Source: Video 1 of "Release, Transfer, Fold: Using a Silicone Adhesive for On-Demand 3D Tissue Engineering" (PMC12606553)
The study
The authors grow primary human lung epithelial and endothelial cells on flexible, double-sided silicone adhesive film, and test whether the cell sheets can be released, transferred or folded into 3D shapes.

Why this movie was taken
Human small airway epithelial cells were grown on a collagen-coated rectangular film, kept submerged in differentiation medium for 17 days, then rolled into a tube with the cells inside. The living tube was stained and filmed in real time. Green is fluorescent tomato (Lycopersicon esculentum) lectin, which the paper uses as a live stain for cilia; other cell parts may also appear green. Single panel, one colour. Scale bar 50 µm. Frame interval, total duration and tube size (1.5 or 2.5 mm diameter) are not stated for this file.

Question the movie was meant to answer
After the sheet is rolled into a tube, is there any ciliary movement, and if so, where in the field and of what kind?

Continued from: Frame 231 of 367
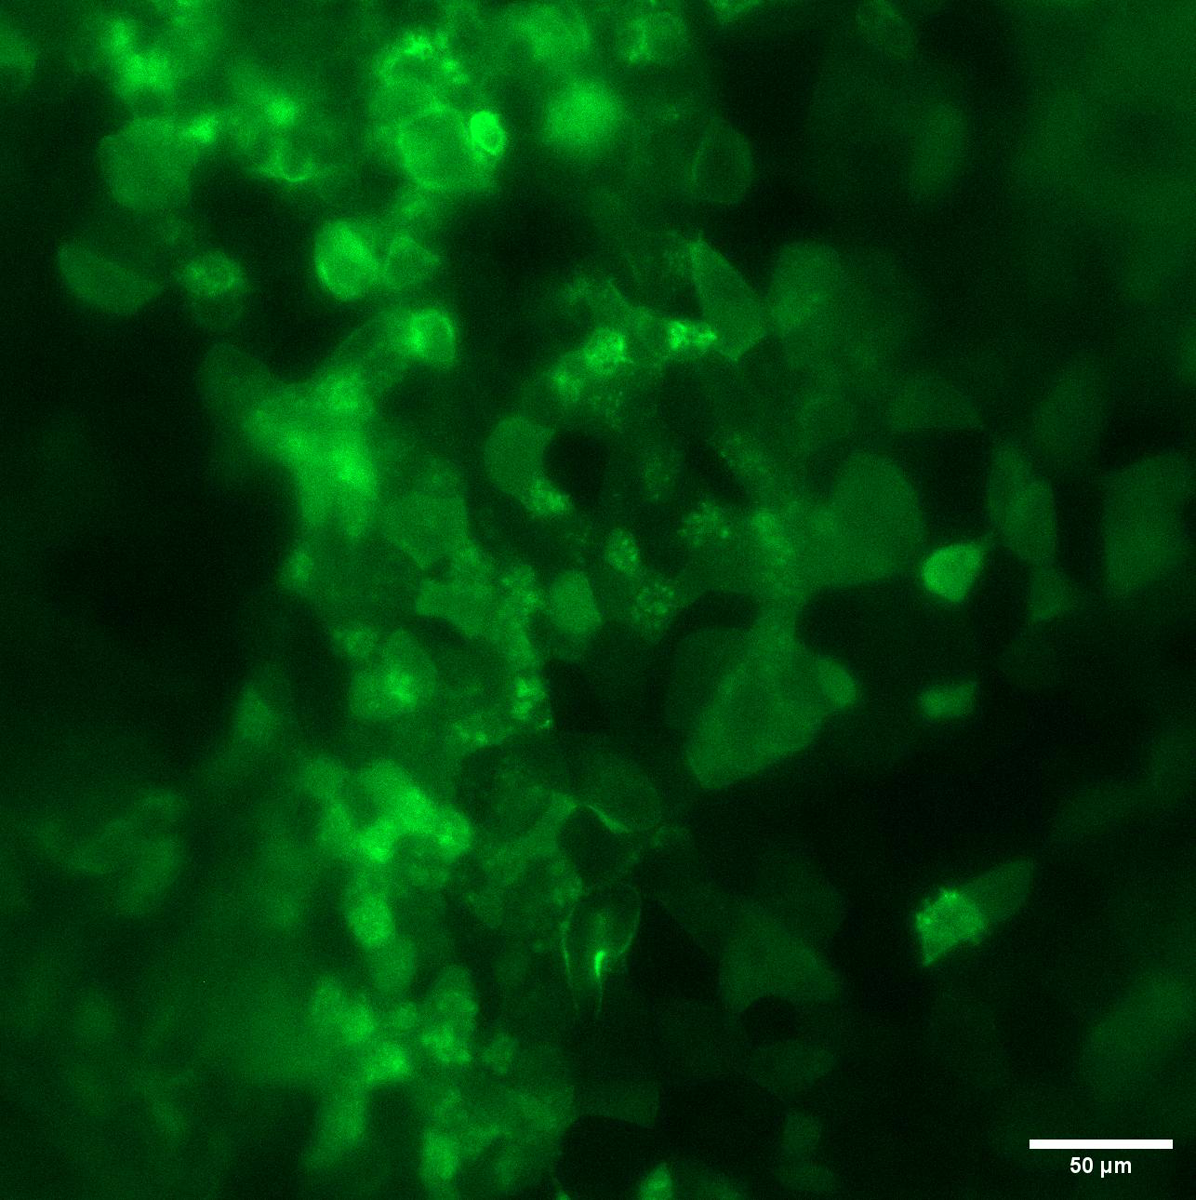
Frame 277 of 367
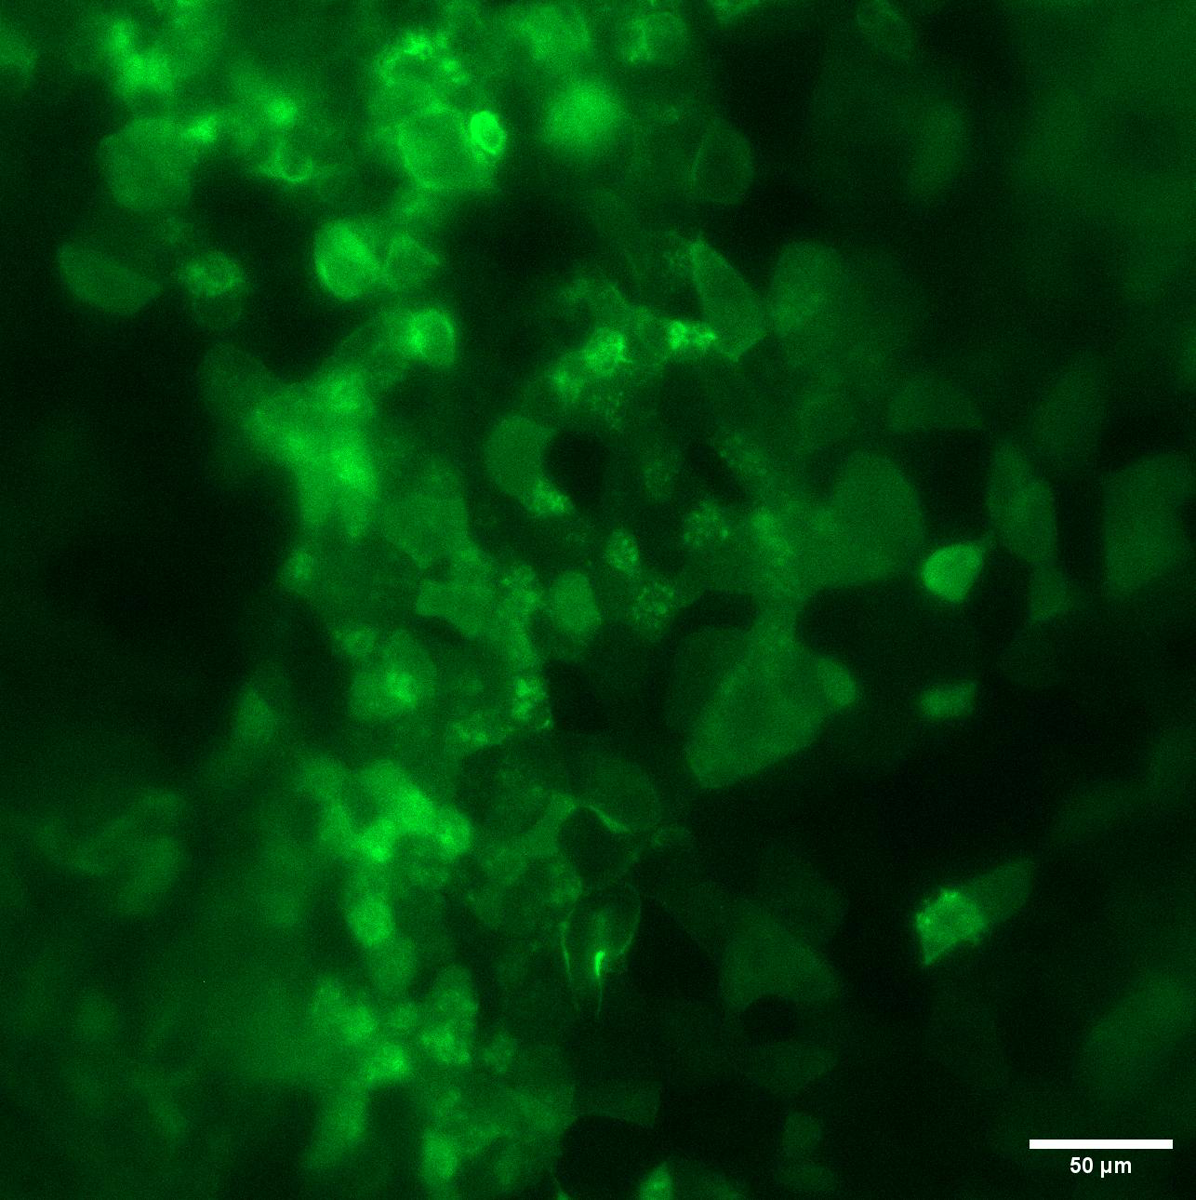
The scattered cilia keep beating at close to their earlier tempos, and the spot that had stalled does not restart. The fastest active structure visible, at the edge of a pale cell in the out-of-focus upper wall, repeats every 3 to 4 frames, while the slowest one still running, on the rim of a rounded bright cell, takes about 21. A single patch of tissue with one medium and one temperature thus contains cilia running about sixfold apart in tempo. Differences in maturity, energy supply, calcium or cyclic nucleotide signals, or mechanical load from mucus and bound lectin could each produce this; nothing here separates them.

The upper patch smears and resolves because it is sampled at different points of its strokes. The loose ring of dots keeps the same layout simply because it is not moving, so its return to form says nothing about tethering to basal bodies. The hooked streak and the isolated bright cell also show no stroke.

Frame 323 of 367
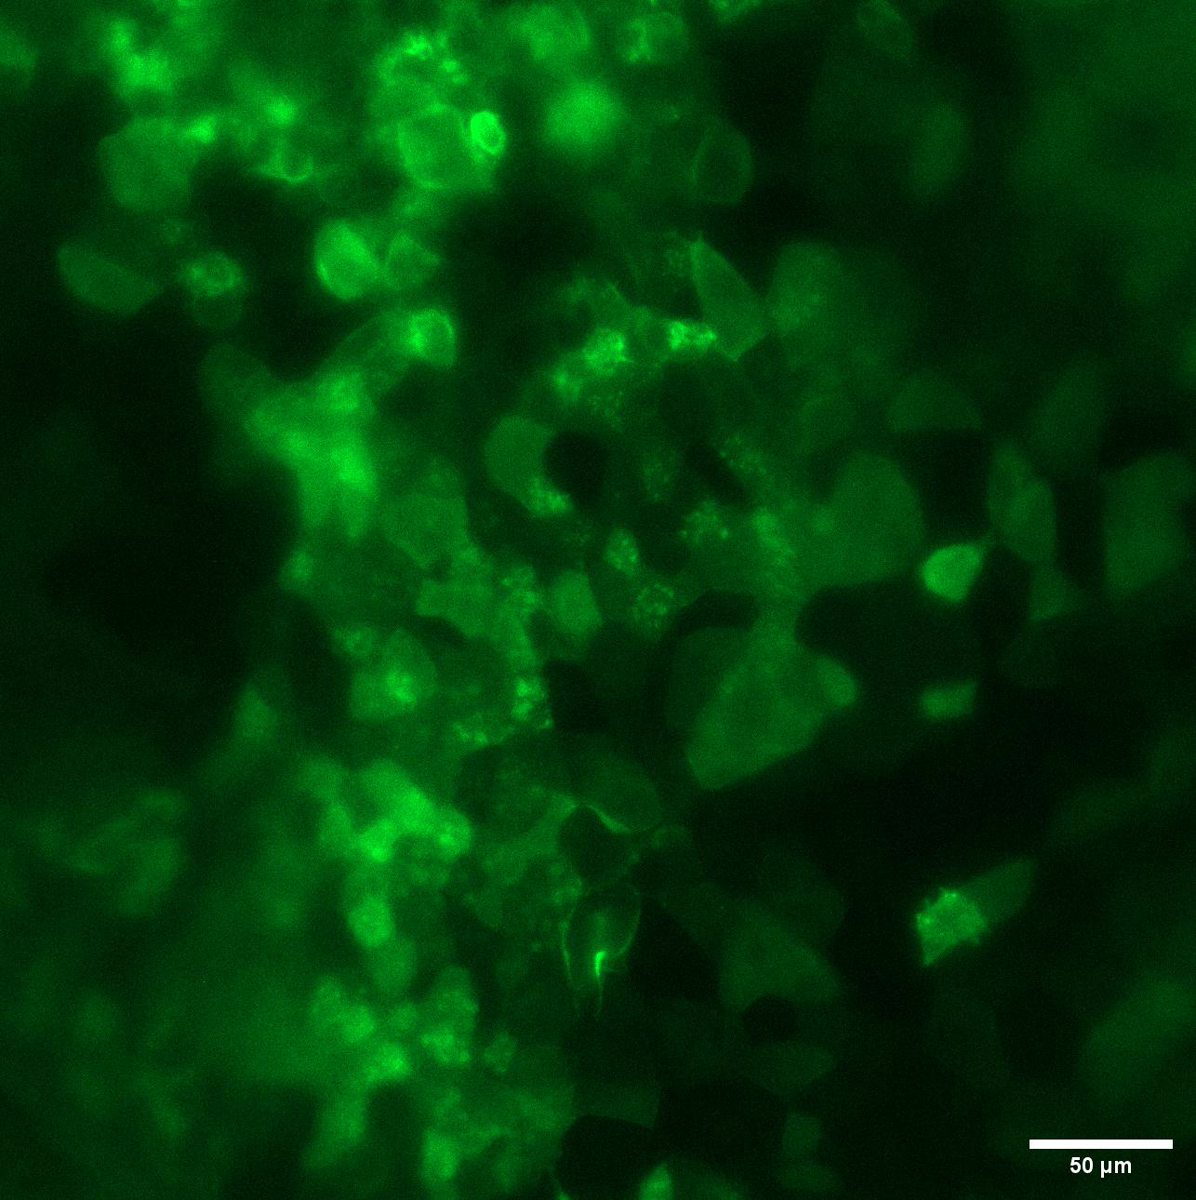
Neighbouring beating spots go on without keeping time with each other. In several pairs only 10 to 25 µm apart, one member repeats clearly faster than the other; beside the hooked streak, a spot with a cycle of about 8 frames lies next to the swinging dot with a cycle of about 15. Structures at different tempos cannot hold a fixed phase, so no metachronal wave runs across these pairs. In a mature airway, neighbouring cilia keep a regular delay that moves fluid one way; here each set probably stirs its own surroundings.

The upper dotted patch alternates between spotted and slanted, streaky forms as its two rhythms drift in and out of step, and the band of bright, faintly striped surface next to it also beats weakly, about every 10 frames. The loose ring and the compact cluster stay fixed. That contrast, side by side in the same focal plane, favours dynein-driven bending in the upper patch over focus change or vibration.

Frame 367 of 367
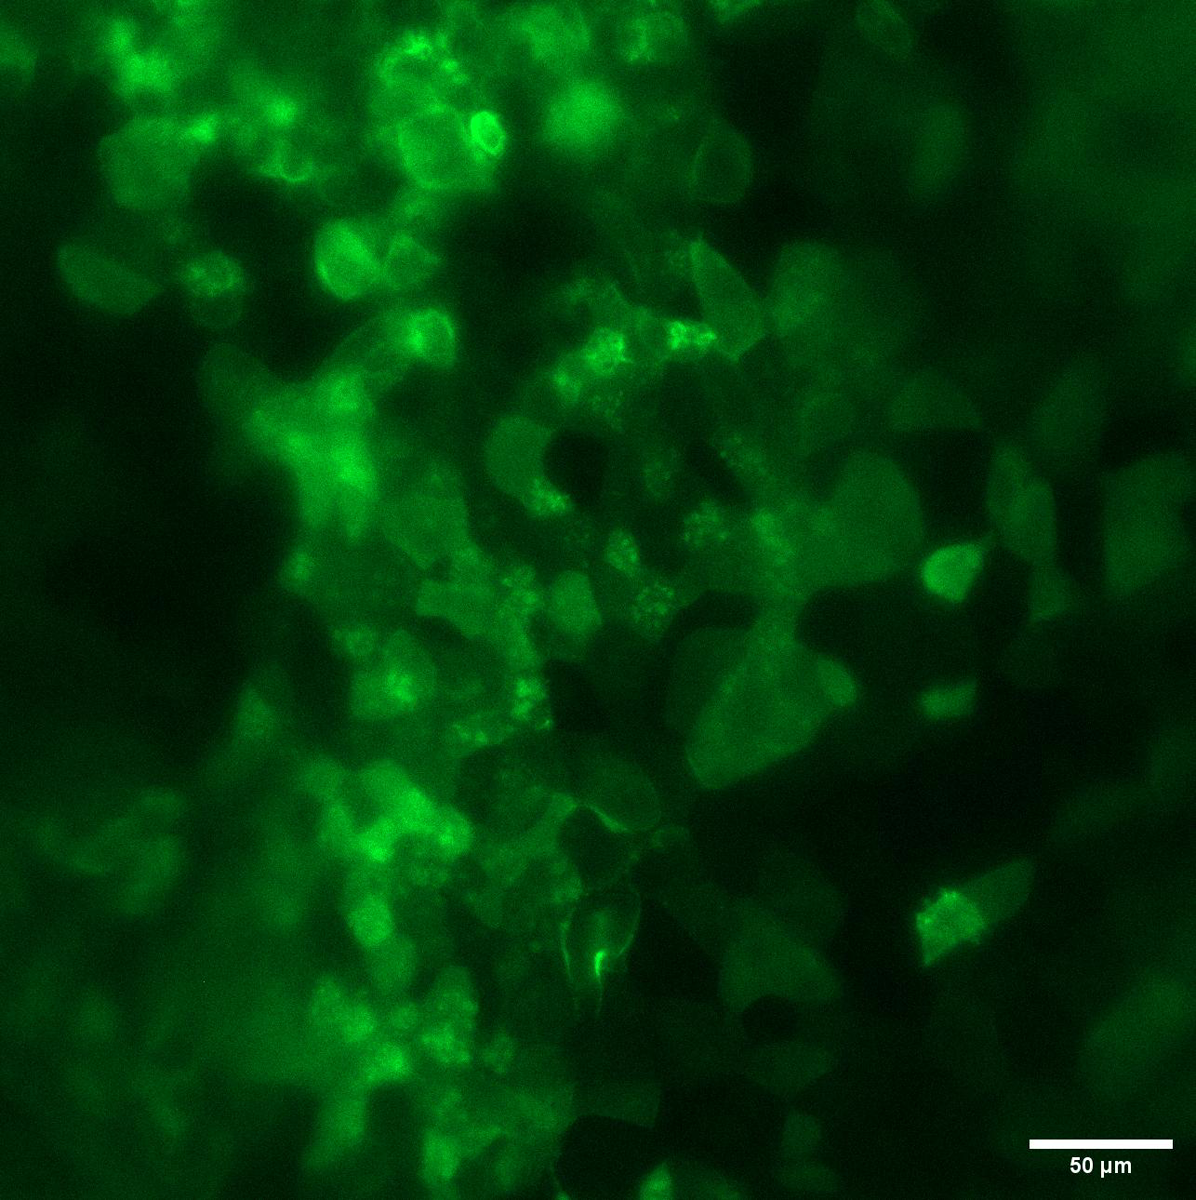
The rolled epithelium ends the movie intact and still beating in most of its active spots, somewhat more slowly than at the start. Compared with the first third of the movie, the typical spot has slowed by about 3 to 4% over the last third, and a few by about 10%; the dot beside the hooked streak also swings a little less far. Cooling, light exposure, falling ATP or lectin load could each slow dynein, and the spot that stalled may be an extreme case. Lectin signal falls gradually by about a tenth over the whole movie, in beating and silent areas alike, which is most simply photobleaching.

So the movie's answer is yes: cilia move after rolling, in scattered places and as repeated, anchored strokes. They differ in tempo and in stroke direction, even between neighbours. The loose ring of dots, the compact cluster, the hooked streak and the isolated bright cell never show a stroke. No wave or transported material is visible, so nothing here shows that the tube clears mucus.

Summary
A small airway epithelium clears mucus when its multiciliated cells beat their cilia: dynein slides the microtubule doublets, and the membrane-covered shafts bend. This sheet was differentiated submerged and then rolled. Tomato lectin labels cell-surface sugars, so it can show cilia, but it also marks mucins and other glycoproteins.

Frame times are unknown, so I use frame numbers. From 1 to 367 the cells kept their borders and neighbours, with no visible shedding or contraction, while lectin signal faded evenly by about a tenth, probably by bleaching. From the first frames, about twenty small spots swung back and forth on the spot, each with its own steady rhythm of roughly 4 to 24 frames per cycle. A dot beside the hooked streak swept about 2.8 µm, two dots in the upper central patch beat at about 11.5 and 18 frames along nearly perpendicular axes, and a dim cell carried a broad sweeping band with a 6-frame cycle. One slow beater weakened after about frame 140 and had nearly stopped by about 230. Most others continued, slowing typically by 3 to 4%. The loose ring of dots, the compact cluster, the hooked streak and the isolated bright cell did not beat.

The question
Yes. Periodic movement continues after rolling, and cilia are its most likely source: it is rhythmic, anchored, returns along the same path, and stands beside motionless structures in the same focal plane, which excludes focus drift or whole-tissue vibration as the cause. It occurs in scattered spots over about 250 µm of the in-focus and nearby wall, mostly in the central speckled cells and among the rounded cells near the hooked streak. Most of the lectin-bright area does not move. The strokes are local and uncoordinated: neighbours 10 to 25 µm apart often run at different tempos, and stroke axes vary. I saw no travelling wave or transported material, so mucus clearance is not shown. Beats per second need the frame rate; at an assumed 30 frames per second the range would be about 1 to 8 per second, below the roughly 12 per second seen in lectin-stained human trachea (PMC7468155). If the camera was too slow, true beats could be faster. Out-of-focus wall could hide other active cells.

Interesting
1. Tempo differs about sixfold between spots, and strokes differ in direction even inside one patch. Newly formed cilia beat in random directions before aligning (PMC10689204), so these cells may be immature; rolling may also have disturbed them. Confidence is moderate for the disorder, low for its cause. Filming the same sheet flat and then rolled, with basal-foot staining for polarity, would separate these.

2. One slow beater lengthened its cycle, lost amplitude and almost stopped between frames 140 and 230, and most others slowed slightly. Light damage, cooling, falling ATP or lectin bridging between cilia could explain it; another lectin, wheat germ agglutinin, lowered beat frequency by about 15% in mouse trachea (PMC7468155). Confidence in real slowing is moderate. Varying light dose, temperature and lectin dose, with unstained controls in transmitted light, would test it.

3. Bright dots are a poor guide to motile cilia: a loose ring and a compact cluster never moved, while a faint, nearly dark area beat strongly. The still dots may be granules, endosomes or immobile cilia. Confidence that they are not beating is high; identity is open. Staining the same cells for acetylated tubulin, FOXJ1 and an endosome marker would identify them.

